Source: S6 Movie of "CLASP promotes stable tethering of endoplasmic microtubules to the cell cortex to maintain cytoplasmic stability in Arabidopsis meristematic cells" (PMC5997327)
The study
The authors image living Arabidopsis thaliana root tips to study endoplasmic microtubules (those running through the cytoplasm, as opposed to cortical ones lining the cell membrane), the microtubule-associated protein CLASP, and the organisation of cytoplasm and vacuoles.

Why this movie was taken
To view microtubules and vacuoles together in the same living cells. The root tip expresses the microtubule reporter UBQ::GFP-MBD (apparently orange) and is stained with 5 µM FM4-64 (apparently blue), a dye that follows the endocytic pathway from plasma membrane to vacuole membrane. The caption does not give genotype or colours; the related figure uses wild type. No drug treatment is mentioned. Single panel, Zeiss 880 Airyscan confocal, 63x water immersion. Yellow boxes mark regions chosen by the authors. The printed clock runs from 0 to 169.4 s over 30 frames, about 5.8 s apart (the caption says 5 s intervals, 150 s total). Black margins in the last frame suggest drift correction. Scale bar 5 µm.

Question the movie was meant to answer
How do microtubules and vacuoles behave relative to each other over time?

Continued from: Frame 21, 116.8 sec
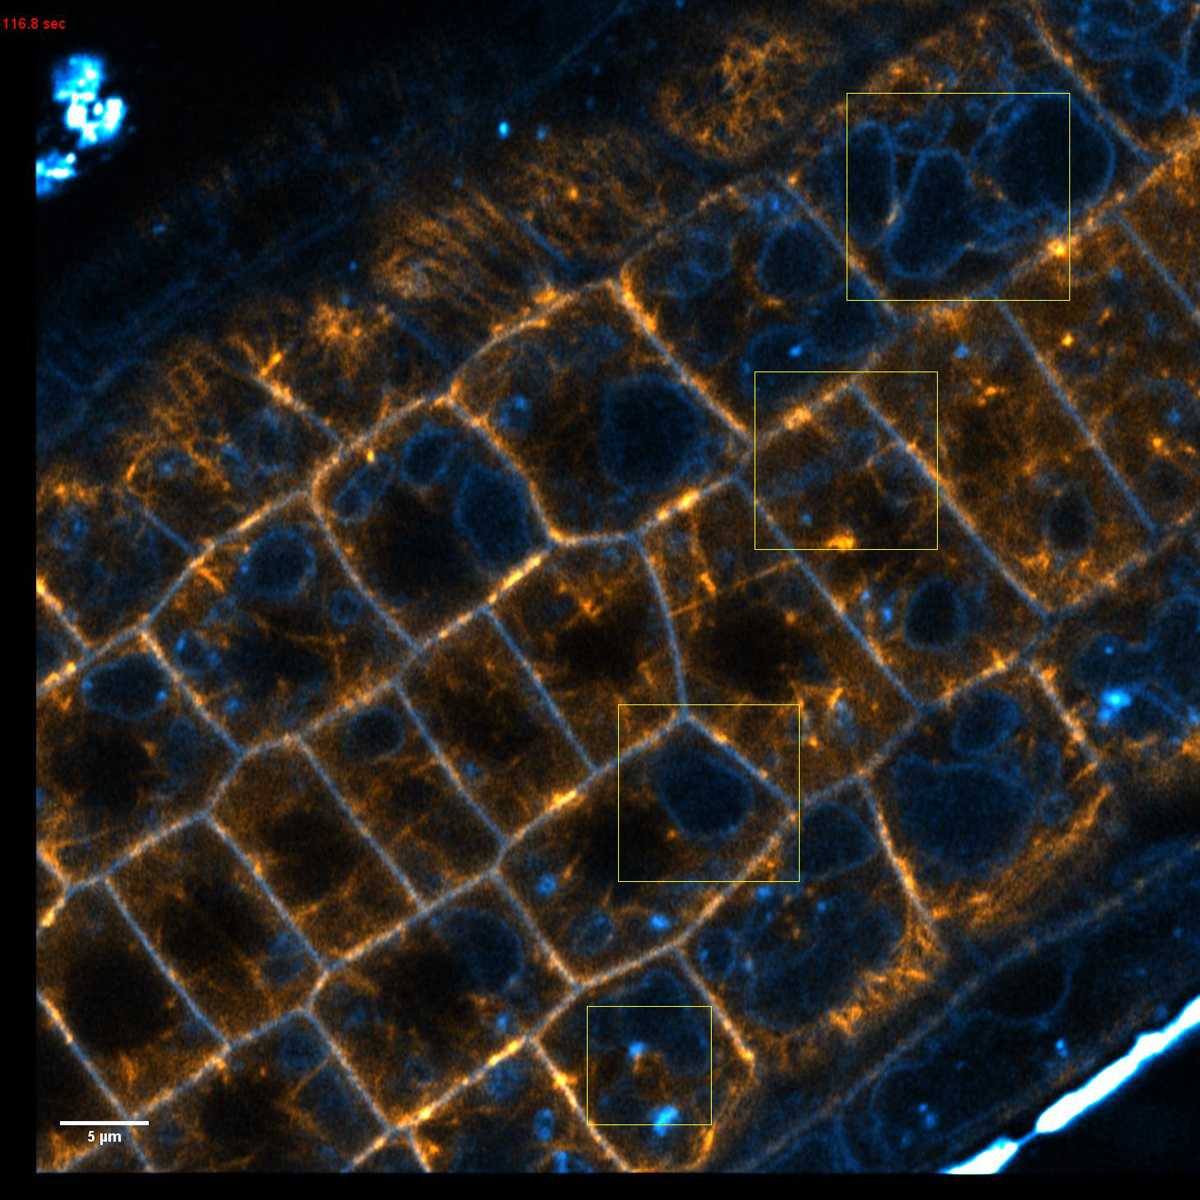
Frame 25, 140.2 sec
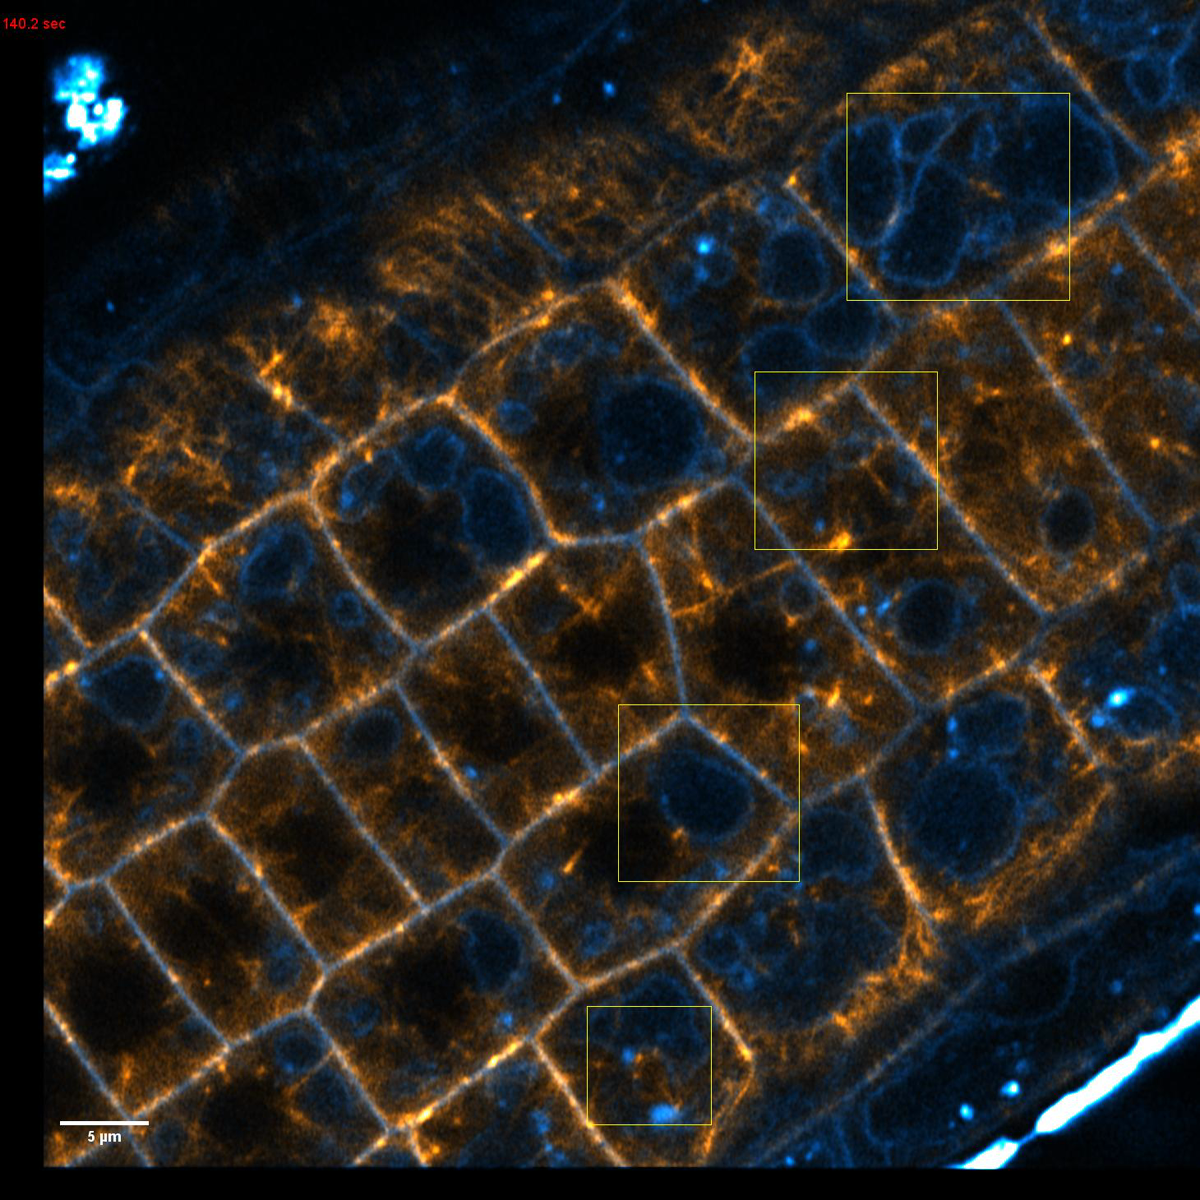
The lobed vacuole in the large outer cell rounds up while the microtubules beside it stay largely in place. It remains broad and lobed for the first half of the interval. Its lobe toward the inner corner then narrows into a small separate ring about 2 µm across and fades, leaving a nearly circular main profile within about 12 s, as the compartment above turns broader and more irregular. The main profile loses only about a seventh of its area, so the rounding mostly reflects this lobe being cut off or sinking out of the optical section. The two parts may still join out of plane: after auxin treatment, 3D views show most vacuole compartments remain interconnected (PMC7227418). FM4-64 bodies appear around the junction of these compartments and shift toward the inner side, consistent with endosome transport, but no fusion with the tonoplast is resolved. The outer filaments persist, slightly more spread by the end.

In the uppermost box, the left vacuole widens and the central one's border with its right neighbour becomes indistinct. A GFP-MBD filament still lies between these two, so a tilted membrane is likelier than fusion. The GFP-MBD streak between left and central vacuoles persists, as does the spot beside the third box's vacuole, extending the evidence for lasting proximity.

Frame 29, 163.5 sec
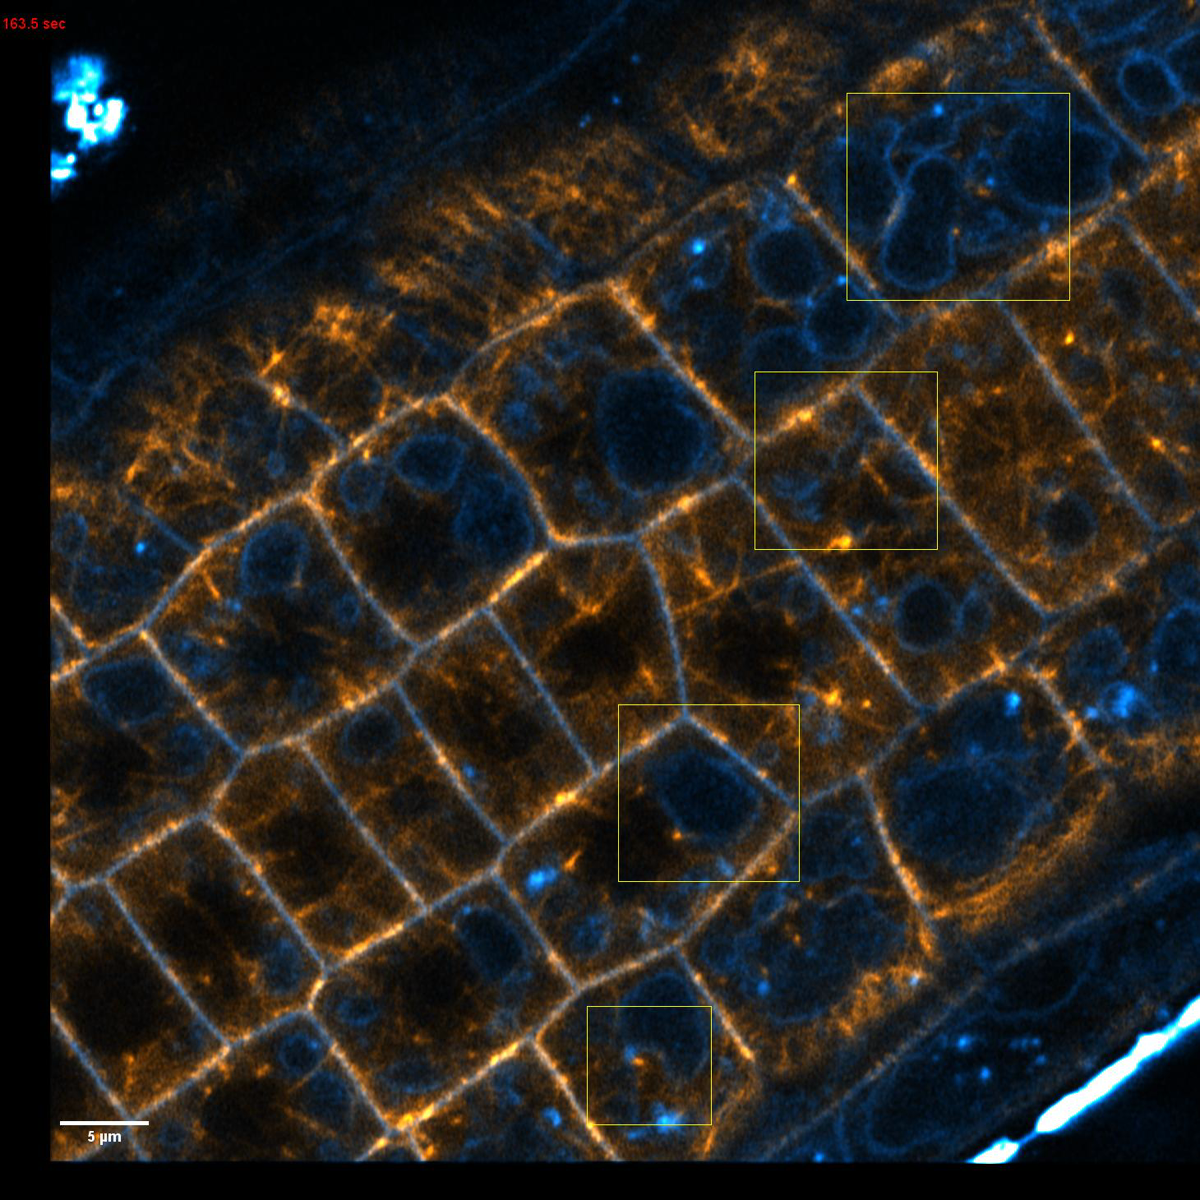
The vacuoles' shape changes are reversible, while the neighbouring microtubules last longer than the shapes. In the large outer cell, the vacuole that had rounded up broadens again within about 20 s into a wide dome beneath a faint arched membrane, extending back toward the inner corner where its lobe had been lost from view. Its profile area hardly changes, so this is reshaping, or the lobe returning to the optical section, more than swelling. The filaments outside it draw into a smoother, more compact band, curving alongside both vacuole and cell edge. Bundling, or fitting into the remaining cytoplasm, could explain this without pulling on the tonoplast.

In the uppermost box, the central vacuole narrows at a waist and regains a distinct border toward its right neighbour, which weakens the fusion reading I left open. The GFP-MBD streak along its left side persists, as does the spot beside the third box's vacuole, now bright again.

In the third box's cell, FM4-64 signal that has lain within about 2 µm of a GFP-MBD filament for over a minute brightens into a cluster, by gathering more bodies or moving into the optical plane. Staying beside a microtubule does not show transport along it.

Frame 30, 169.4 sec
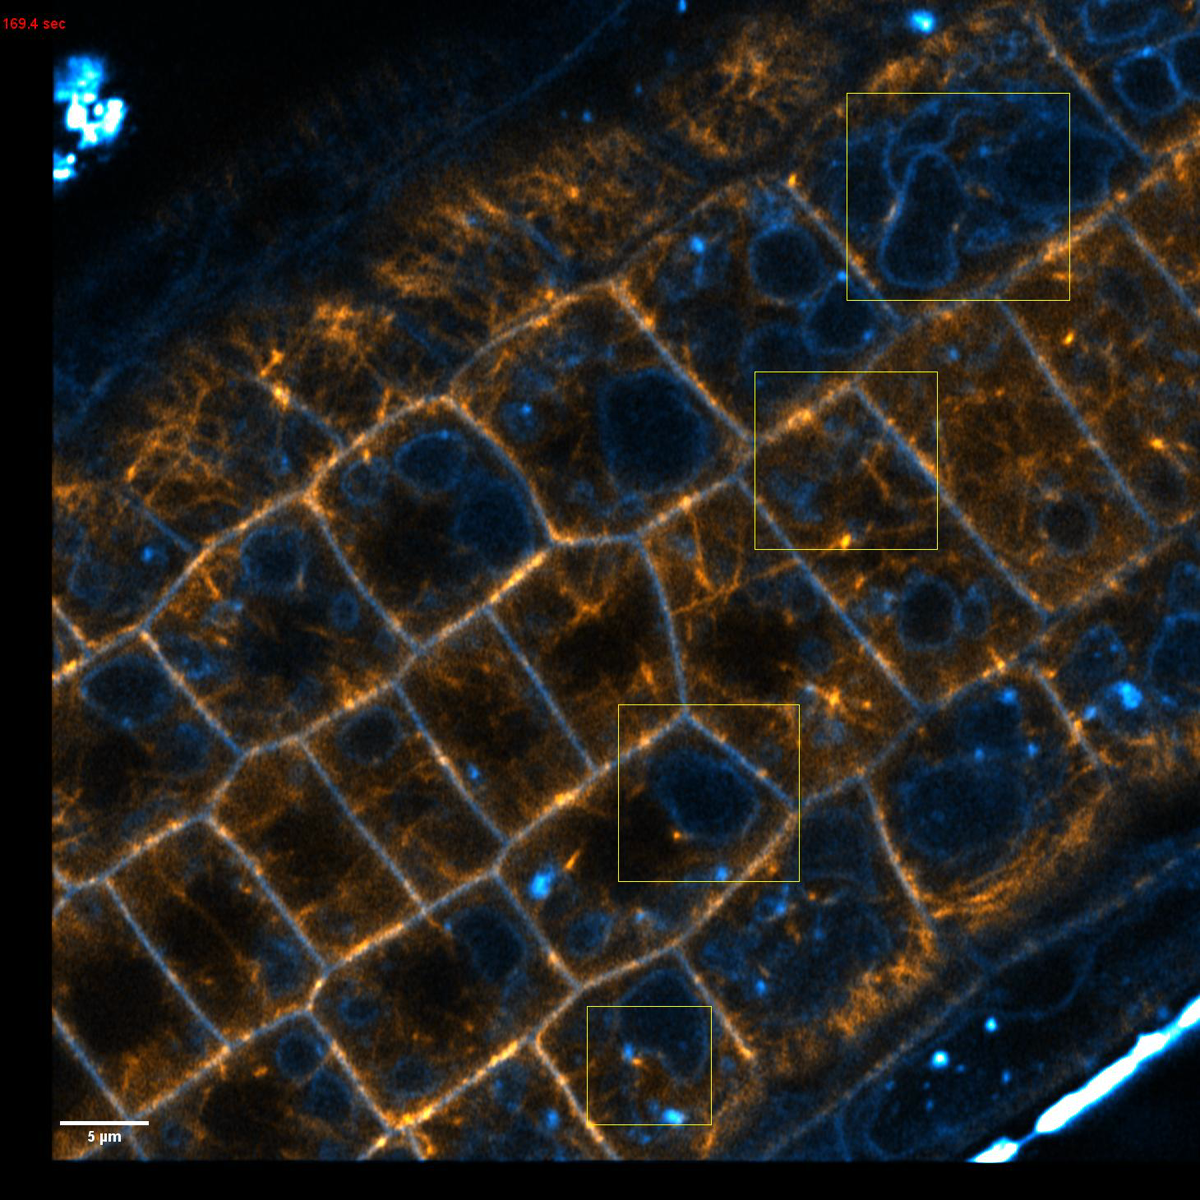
Over these last 6 s, vacuoles change subtly while FM4-64 bodies relocate and most microtubules stay put. In the large outer cell, the arched membrane above the lobed vacuole fades. One FM4-64 body stays at its junction with the upper compartment and a second appears beside it, probably an endosome moving in or entering focus, with no fusion resolved. The filaments outside remain a curved band, but separate into finer strands near the cell corner. In the uppermost box, the central vacuole keeps its waist and the GFP-MBD streak beside it.

The third box's spot remains at its vacuole, and the FM4-64 cluster in that cell stays beside its filament. In the lowest box, the FM4-64 body still lies within a micrometre of the GFP-MBD spot at an indented vacuole edge, about 70 s after the two came together.

Overall, the movie shows pliable vacuoles among partly longer-lived microtubules, with some lasting proximity. Whether microtubules shape vacuoles cannot be decided without roots lacking microtubules or actin filaments.

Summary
In these root meristem cells, pliable vacuoles share a crowded cytoplasm with microtubules, some of which outlast the vacuole shapes. FM4-64 had already reached the tonoplast at 0 s, so endocytic traffic connects plasma membrane to vacuole. Vacuoles changed shape within seconds to tens of seconds, while walls and probable nuclei stayed in place. In the large outer cell, the lobed vacuole's notch flattened and returned; its lobe narrowed into a separate ring and faded, leaving a nearly circular profile by 140.2 s that broadened again by 163.5 s. In the uppermost box, the central vacuole became pointed by 93.4 s, elongated by 140.2 s and waisted by 163.5 s. The third box's vacuole widened by about a third in one step between 87.6 and 93.4 s. In the lowest box, the membrane between a small round vacuole and its large neighbour was gone by about 76 s. These last two may be fusions, but movement out of the plane is equally possible. Cortical microtubules remained along the side walls. Some endoplasmic filaments lasted throughout; others turned over, regrouped or moved through focus, such as the second box's straight filament, which faded after about 95 s. FM4-64 bodies in the peripheral cell relocated between frames, probably on actin. Varied shape changes in neighbouring cells suggest local forces, although slow focal drift may contribute.

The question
Partly answered. Microtubules and vacuoles stay close, but do not move as one unit: vacuole outlines change while nearby microtubules often persist. A GFP-MBD streak stays distinct between two vacuoles in the uppermost box from about 29 to 169.4 s as their contours change. A spot stays beside the third box's vacuole from 0 to 169.4 s, dimming to about half around 35 s and brightening again. In the large outer cell, filaments remain outside the lobed vacuole but do not follow its notch; some may be cortical microtubules on the curved outer face. Lasting proximity is clear; attachment is not, because cytoplasmic gaps would bring the two together anyway. With one optical plane and unlabelled actin, the movie cannot show which shapes the other. In the authors' companion movie S4, vacuoles keep reshaping for 120 s in an oryzalin-treated root, so intact microtubules seem unnecessary for such motion. Actin is a stronger candidate, as auxin-induced vacuole constriction depends on it (PMC7227418).

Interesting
1. The third box's GFP-MBD spot lies between the vacuole and a probable nucleus throughout. It could be a microtubule bundle seen end-on, or a site linking the two organelles. In the authors' S2 movie, wild-type endoplasmic microtubules radiate from the nuclear surface, which favours a bundle meeting the nucleus. The position is clear, the function a guess. Nuclear-envelope and tonoplast markers in 3D, then brief oryzalin, would test whether the organelles separate.

2. In the lowest box, an FM4-64 body, bright from about 70 s, closes to within 0.5 µm of a GFP-MBD spot at the vacuole edge by 99 s and stays within a micrometre to the end, while the spot brightens. It may be an endosome held at a microtubule: CLASP is known to stabilise SNX1 endosomes along cortical microtubules (PMC9096829). Confidence is low. An SNX1 marker, faster stacks and separate oryzalin and latrunculin treatments would help.

3. The peripheral cells outside the files show little GFP-MBD but mobile FM4-64 bodies. They may be root-cap cells with low reporter expression or sparse microtubules. The difference is clear, its cause unknown. Tubulin immunostaining and a cell-type marker would distinguish these.

